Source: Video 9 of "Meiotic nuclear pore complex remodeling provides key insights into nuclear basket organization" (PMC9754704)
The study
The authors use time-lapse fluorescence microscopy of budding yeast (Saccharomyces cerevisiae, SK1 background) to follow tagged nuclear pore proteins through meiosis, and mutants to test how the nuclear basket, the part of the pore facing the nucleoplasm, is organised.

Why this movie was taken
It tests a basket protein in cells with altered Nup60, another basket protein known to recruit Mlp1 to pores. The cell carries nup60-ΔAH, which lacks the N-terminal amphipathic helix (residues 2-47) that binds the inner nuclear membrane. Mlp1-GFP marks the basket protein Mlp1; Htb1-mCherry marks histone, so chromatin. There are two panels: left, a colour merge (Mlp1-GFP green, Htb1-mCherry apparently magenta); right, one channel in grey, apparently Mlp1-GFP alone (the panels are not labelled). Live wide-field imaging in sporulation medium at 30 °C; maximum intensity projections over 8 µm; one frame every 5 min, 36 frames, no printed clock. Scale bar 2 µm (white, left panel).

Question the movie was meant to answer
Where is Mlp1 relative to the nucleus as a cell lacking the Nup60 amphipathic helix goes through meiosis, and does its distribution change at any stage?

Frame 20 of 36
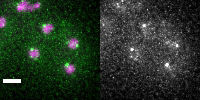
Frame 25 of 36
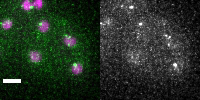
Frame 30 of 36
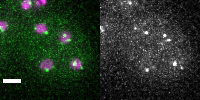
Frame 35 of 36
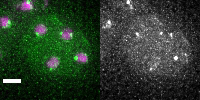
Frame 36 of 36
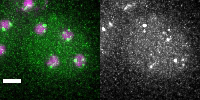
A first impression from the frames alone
A dominant Mlp1 focus repeatedly forms, disperses and changes side in gamete nuclei lacking the Nup60 helix. Seen: each gamete nucleus carries one or a few bright Mlp1 foci over weak, grainy signal, and the main focus often sits on a different side in the next frame. The uppermost nucleus has it above in frame 20, below in 21, left in 23 and right in 24. The left nucleus has a focus in 20, only diffuse signal in 21, an edge focus in 22 and diffuse signal again in 23. Known: vacant pores or reduced Nup60 can mislocalise Mlp1 into foci. Inference: without the helix, Mlp1 may behave as a self-associating pool that condenses and dissolves, rather than staying at stable pore sites. Alternatives are a rotating nucleus with one pore cluster, or depth and focus changes. The background predicts altered recruitment, but not this reversible exchange.

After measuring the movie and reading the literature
Basket protein gathers into shifting spots in spores
In one yeast cell whose Nup60 lacks its membrane-binding end, the pore-basket protein Mlp1 gathers into one or two bright spots in gamete nuclei, as the authors report; the apparent jumping and fading of the spots can be explained by frames that are really about 15 minutes apart and by coarse depth sampling.

When these yeast cells form gametes, the basket protein Mlp1 leaves the old pores during meiosis II and must be re-recruited in four new nuclei. Nup60 does the recruiting, and here it lacks its membrane-binding helix. The first reader saw a dominant Mlp1 focus that forms, disperses and changes side. What would decide the mechanism, 3D tracking against a second landmark, cannot be done with this movie, and no second mutant Mlp1 movie exists in the set.

The foci are real in this one cell. One peak exceeds the next by more than 1.5-fold in 52 of 80 nucleus-frames, against 9 of 68 for wild-type Mlp1 and 5 of 52 for Nup1. The other 28 have no single dominant focus. The quoted side changes check out: the upper focus lies at +132°, -108°, -168° and -4° in frames 20, 21, 23 and 24. Successive directions are unrelated (mean cosine -0.04, n=49), whereas a planted slow focus scores 0.77.

The clock changes the meaning. The legend says 5 min per frame, but six montage panels of this cell match frames 9, 13, 15, 18, 21 and 29 by eye at 15 min spacing, and the imaging table lists 15 min. The wild-type Mlp1 pattern is also lost: correlation 0.07 at 5 min and -0.06 at 15 min, against 0.02 in the mutant. Changing side is not peculiar to the mutant. The Nup60ΔAH movie keeps slightly more memory (0.16).

Dispersal is clear only in the left nucleus, weak in 6 of 20 frames; the upper and right are weak in one each and the lower-right in none. Over frames 20-22 its focus flux falls from 2155 to 1210 and recovers to 1958 with total signal within 10%, which favours redistribution. But depth was sampled every 1 µm. A simulated fixed cluster, with assumed axial blur, drops below 0.65 of full height in 16-46% of frames; the left nucleus does so in 30%. Clipping hides such changes in the brighter nuclei.

The paper reports the main result. It describes Mlp1 puncta like those of nup60Δ cells, cites this movie, and scores punctate and diffuse nuclei. Core pore proteins look normally distributed in this mutant, which argues against pore clustering. The nearest other paper opened links Mlp1 foci without Nup60 to Pml39-mediated dimer linking, so self-association is plausible but untested here.

My reading is misplaced Mlp1 clusters viewed too rarely and too coarsely in depth (about 70%); tumbling or sliding is inferred. Reversible dissolution is about 12%. The mislabelled interval matters for anyone taking rates from this movie.

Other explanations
1. Reversible condensation and dissolution of an Mlp1 pool (the reader's reading). About 12%. For: left nucleus focus flux 2155, 1210, 1958 over f20-22 with total 9863, 9209, 10091; focus and remainder anticorrelate in the right and lower-right nuclei (-0.49, -0.45). Against: clear in 1 of 4 nuclei; no such anticorrelation in the upper and left nuclei (-0.08, +0.21), while one wild-type nucleus also has -0.45; across the left nucleus total is lower in weak frames (7814, n=6, vs 8984, n=8); focus-flux CV is not clearly above wild type; depth sampling predicts fades of this size.

2. Depth sampling: 8 sections at 1 µm, maximum projection. About 50% as the main cause of the fading specifically (this does not compete with the cluster explanation). For: simulated peak of a fixed cluster falls to 0.23-0.54 of full height at worst; weak frames 16-46% vs 30% seen. Caveat: Gaussian axial profile with assumed widths of 0.69-1.0 µm, not measured. Htb1 sharpness is alike in strong and weak frames (0.204 vs 0.207), but chromatin is too extended to exclude half-step defocus of a small spot.

3. Noise or display artefact as the cause of foci. Under 3%: peaks are a median 10x noise. Clipping does hide brightness changes.

4. Clustered pores carrying Mlp1. About 5%: the paper finds Pom34 and Nup170 normally distributed around nup60-ΔAH gametes; not imaged in this cell.

5. Other or mixed, about 10%.

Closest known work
PMC9754704 (source, opened): nearest. Same foci, same cell, same diffuse class, scored per nucleus at one time. Left as new: only the frame-to-frame behaviour of foci, which this movie cannot interpret.

PMC13490735 (opened by keyword; J Cell Sci 2026): states that NUP60 deletion typically sends Mlp1 to nucleoplasmic foci (citing Feuerbach 2002, Galy 2004, not opened). After Nup60 depletion an Mlp1 NBD fragment is diffuse while an N+NBD fragment forms a bright focus, consistent with Pml39 interlinking Mlp1 dimers. Supports self-association; not meiotic, and no reversible focus dynamics in the passages read.

PMC6711709 (opened by keyword): meiotic pore remodelling and basket return to gamete nuclei; no Mlp1 foci in the passages read.

PMC6467484, PMC9071577, PMC13384433, PMC11416316: search hits only, not opened.

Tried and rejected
In-plane best-rotation alignment: 0.52 neighbours vs 0.48 distant pairs in the mutant, 0.44 vs 0.42 in V4. The search over 24 angles inflates both, so it neither shows nor excludes rotation; out-of-plane tumbling is invisible in projections.

Dominant-focus direction memory in V4 (0.31) and V3 (-0.40) rests on 5 and 4 pairs, too few; whole-pattern correlation was used instead.

Pom34 (V5) as a focus control: the discarded central pore mass falls inside nuclear windows and raises the focus share.

Focus strength vs Htb1 peak or width: no consistent link. I first took this and equal Htb1 sharpness as evidence against depth effects; the simulation in a check shows that was too strong, and I withdrew it.

